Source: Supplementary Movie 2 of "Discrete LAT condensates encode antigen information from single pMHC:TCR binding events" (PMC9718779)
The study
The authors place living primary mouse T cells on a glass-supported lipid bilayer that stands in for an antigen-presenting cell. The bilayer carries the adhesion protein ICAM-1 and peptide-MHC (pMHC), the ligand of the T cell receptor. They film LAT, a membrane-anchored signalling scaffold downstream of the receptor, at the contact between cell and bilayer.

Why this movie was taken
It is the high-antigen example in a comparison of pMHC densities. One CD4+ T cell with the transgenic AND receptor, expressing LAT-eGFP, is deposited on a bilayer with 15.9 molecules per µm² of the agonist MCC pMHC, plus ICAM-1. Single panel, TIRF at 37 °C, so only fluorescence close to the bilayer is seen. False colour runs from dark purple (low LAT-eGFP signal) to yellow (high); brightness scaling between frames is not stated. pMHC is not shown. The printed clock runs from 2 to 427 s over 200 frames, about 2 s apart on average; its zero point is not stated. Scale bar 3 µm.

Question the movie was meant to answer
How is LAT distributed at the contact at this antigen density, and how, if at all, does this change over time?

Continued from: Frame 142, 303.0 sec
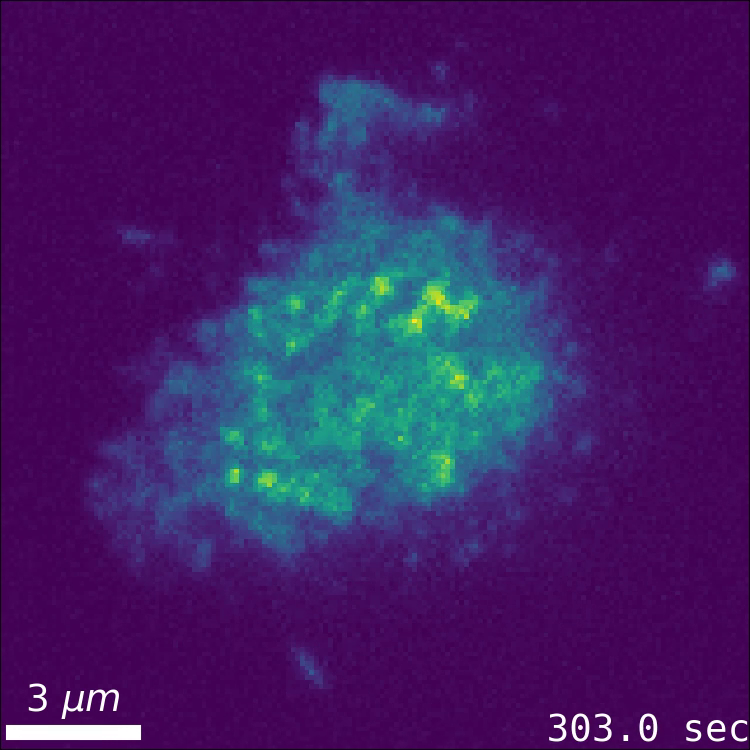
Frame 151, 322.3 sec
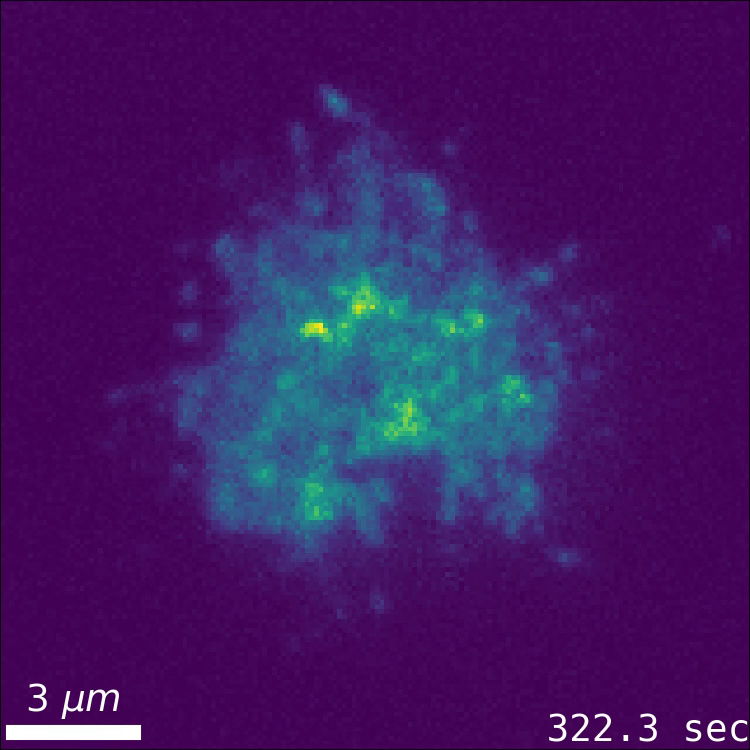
The T cell abandons both lobes, so the polarisation I suggested at 303 s has not held. One lobe's neck vanishes by 309.6 s while fragments of its tip stay lit, which fits poorly attached membrane lifting from the bilayer better than orderly retraction. The other withdraws about 2 µm more gradually. Thin processes then probe outward where the first lobe was lost, and a notch about 2 µm deep opens in another flank, probably from local detachment or contraction.

LAT keeps regrouping. The zigzag becomes a bar and breaks up, and by 316 s three clusters lie behind the new processes. Until 322 s they move inward together at roughly 0.1 µm/s, while a cluster on the opposite flank hardly moves. That argues against whole-cell drift and for renewed local actin retrograde flow, so transport still matters in bursts. Meanwhile a patch about 0.8 µm wide builds nearly in place beside the notch, probably by local LAT capture, but it is off-centre and no stable central accumulation has formed.

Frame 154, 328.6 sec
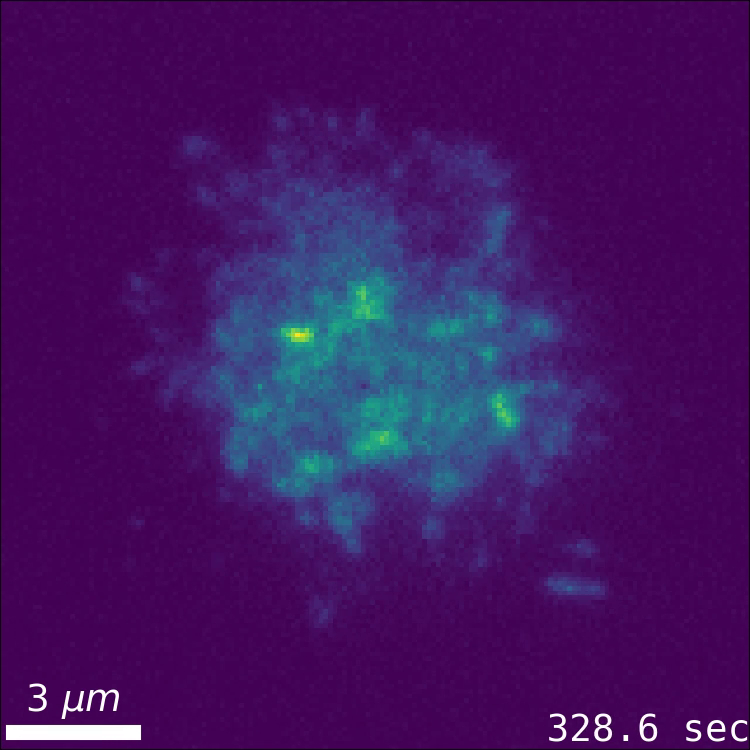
The T cell ends its brief inward burst of LAT transport while continuing to remodel its edge. Of the three clusters I described moving inward, the brightest shifts about 0.4 µm outward, the second stays put and the third fades into a diffuse trace. The patch beside the notch slides about 0.7 µm, mostly sideways, and the cluster on its flank compacts into a short bar. These unlike directions argue against whole-cell drift and suggest locally varying actin forces, with no common flow toward a centre. By 326.5 s a LAT-rich band links the patch to a neighbouring cluster, but it breaks by 328.6 s, too briefly to call fusion.

The notch disappears mainly because the membrane on both sides withdraws; little refills it. On the opposite flank, membrane spreads between the thin processes, then leaves a LAT-poor hollow inside a faint curved rim, probably a ruffle arching off the bilayer.

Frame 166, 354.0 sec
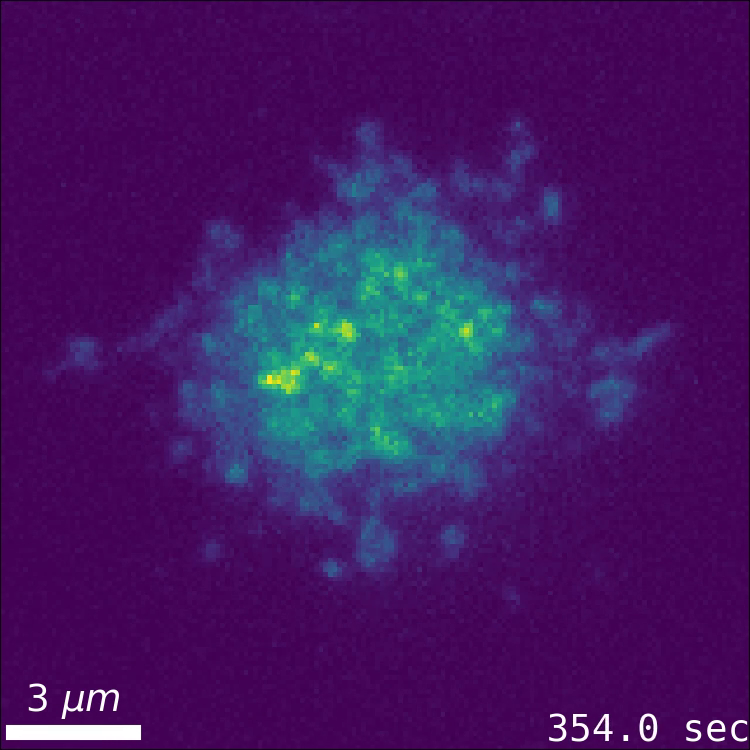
The T cell withdraws its flimsy margin and lets most LAT clusters disperse, while one travels slowly inward. The curved rim and LAT-poor hollow are gone by 333 s, leaving a rounder contact about 8 µm across, as expected if a loosely held ruffle lifted. On the flank of the former notch, a fragment about 1 µm wide separates from the receding margin by about 331 s and stays lit as an isolated contact, drifting some 0.9 µm by 354 s; it is probably an adherent remnant or the tip of a process. Thin processes then reappear on several flanks, one reaching about 3 µm by 354 s, so probing continues around an adherent core.

The brightest cluster moves about 1 µm toward the middle at 0.04 µm/s, stretching and shedding a beaded tail. That fits weak coupling to inward actin flow, with the tail sheared or left behind. By 354 s a bead in this tail matches or outshines the original cluster, probably through local LAT capture. The short bar on another flank and a neighbouring patch fade into diffuse LAT instead. Small puncta now dot the interior, including the formerly cluster-poor middle, though display scaling could exaggerate them; no dominant centre forms.

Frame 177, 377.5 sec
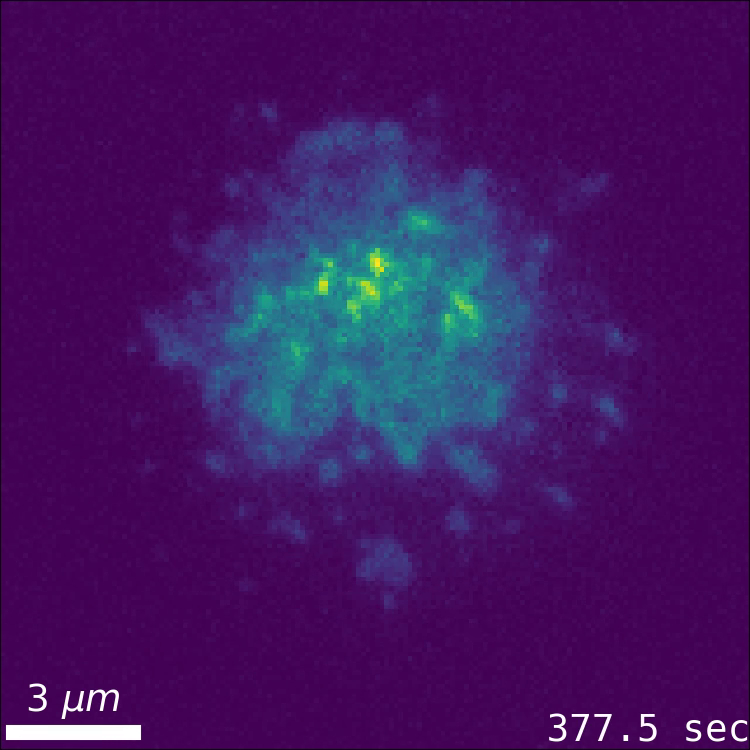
The T cell shifts LAT capture to new sites. The fresh bead left by the inward-moving cluster outlasts its parent, which has faded by 358 s. The bead holds within about 0.5 µm until it splits near 369 s, then fades by 373 s. Meanwhile puncta on a neighbouring flank strengthen from about 362 s, link into an arc nearly 2 µm long by 369 s, rearrange into a zigzag, then break into spots by 377.5 s. Local condensation and shear along actin, or a membrane fold, could explain these forms.

The new group now lies near the middle, but hardly moved to get there: the T cell extended a LAT-poor margin beyond it while the opposite side withdrew. Footprint displacement, rather than LAT transport, thus explains most of this apparent centralisation.

On another flank, an arm reaching over 2 µm borders a dark hollow, then breaks into fragments, probably another poorly attached ruffle. The isolated contact that separated near 331 s persists and shifts only about 0.6 µm while the nearby margin withdraws further, which suggests stable adhesion there despite having no visible connection to the main contact.

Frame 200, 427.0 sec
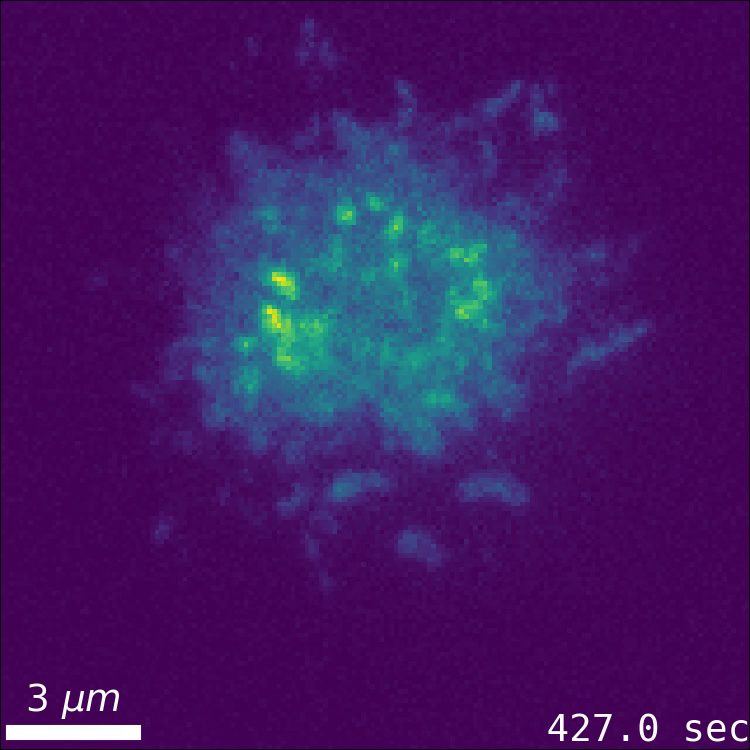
The T cell keeps its LAT grouping near the middle until about 410 s, then breaks it up and ends the movie with clusters loosely ringing a cluster-poor middle. By 386 s the group extends into a beaded band about 3.5 µm long, which then thins out. One bead holds within about 0.4 µm from 386 to 410 s, probably recapturing LAT at anchored receptors, before fading by 418.5 s. Meanwhile LAT builds a patch about 1.5 µm wide on one flank, and by 427 s two bright spots appear along its outer side. The opposite flank's brightest cluster gives way to several weaker ones, so enrichment now lies about 2 µm from the middle. Such local assembly and loss fits turnover of LAT crosslinks better than steady inward transport.

Broad flaps near 386 and 410 s disappear within about 9 s, again suggesting poorly held ruffles. A third, fainter flap spreads around the isolated contact from about 393 s and is gone by 406 s, after which a patch remains about 0.6 µm from the old site. Live membrane therefore still reaches this place, whether or not the final patch is the original one. No lasting LAT centre forms by 427 s.

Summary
The T cell grips the bilayer through LFA-1 and ICAM-1, while agonist pMHC engages its receptors. From other work, ZAP-70 then phosphorylates LAT, and Grb2, SOS and PLCγ1 dock on it and can crosslink it. The cell first touches down at scattered points and shifts without grip until about 25 s. It then spreads to about 7 µm by 34 s and nearly 13 µm by 55 s, probably by actin protrusion. From about 38 s, discrete LAT clusters brighten over dim diffuse LAT, reaching about fifteen by 55 s. Several drift inward at roughly 0.1 µm/s, close to the 0.09 µm/s mean actin flow measured in other T cells [PMC2912367]. The contact then contracts, losing about 40% of its peak area by 98 s, while clusters fall from five or six times the diffuse LAT level to about 2.5 times, where the brightest LAT roughly stays. Clusters line up as a 6 µm beaded line at 84 s, and enrichment keeps regrouping: a ribbon at 147.6 s, spots at 200.8 s, and lines and patches later. Inward transport is partial and intermittent, as near 316–322 s. The margin keeps probing with thin processes and short-lived flaps, and no lasting LAT centre forms by 427 s.

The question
At this antigen density, LAT forms many discrete clusters during spreading (48.9 and 55.3 s). After contraction it becomes a broad, uneven layer with lower-contrast, changing spots, lines and patches (84 s onward; 147.6 and 322.3 s). Clusters mostly sit off-centre or ring a cluster-poor middle, as at 111, 201, 269–303 and 427 s; near-central groupings appear near 147 s and for about 35 s from 376 s, then dissolve. The movie answers clearly that the distribution changes and that no stable centre forms within this time. It answers only partly what the structures are: pMHC and phosphorylation are not shown, membrane folds can mimic clusters, and each frame appears scaled to its own brightest point, so only ratios within a frame can be compared. In the study's companion cell at 0.43 pMHC per µm², clusters are sparser, roughly 7–15 per 100 µm² against about 15–45 here, with similar late contrast. One cell at each density cannot establish the dependence.

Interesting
A LAT-rich patch precedes the receptor-like clusters, starts at about eleven times the diffuse level and by 84 s is an ordinary bead at three times. It could be a vesicle pool, uropod or early condensate that disperses or withdraws. In Jurkat cells, surface LAT clusters within seconds while vesicles are still microns away [PMC5964120], which makes a vesicle pool less likely without excluding it. Confidence in its presence from 25 s is high, in its continuity before that moderate, and in its identity low. Imaging LAT with a plain membrane dye and a vesicle marker such as VAMP7 would test this.

LAT repeatedly takes linear forms (84, 147.6, 217.8, 369 and 386 s). Actin may shape or shear condensates, or membrane may fold. Confidence is moderate that the forms are real and low on cause. Two-colour imaging with F-actin and a membrane marker, plus acute actin inhibition and a LAT mutant lacking its Grb2-binding tyrosines, could separate these.

Some sites hold LAT for 24–40 s (254–294 and 386–410 s) while nearby clusters dissolve. Anchored receptors may recapture LAT there. Confidence is moderate for persistence, low for mechanism. Single-molecule tracking of bound pMHC alongside LAT, with photobleaching of individual clusters, would test it.

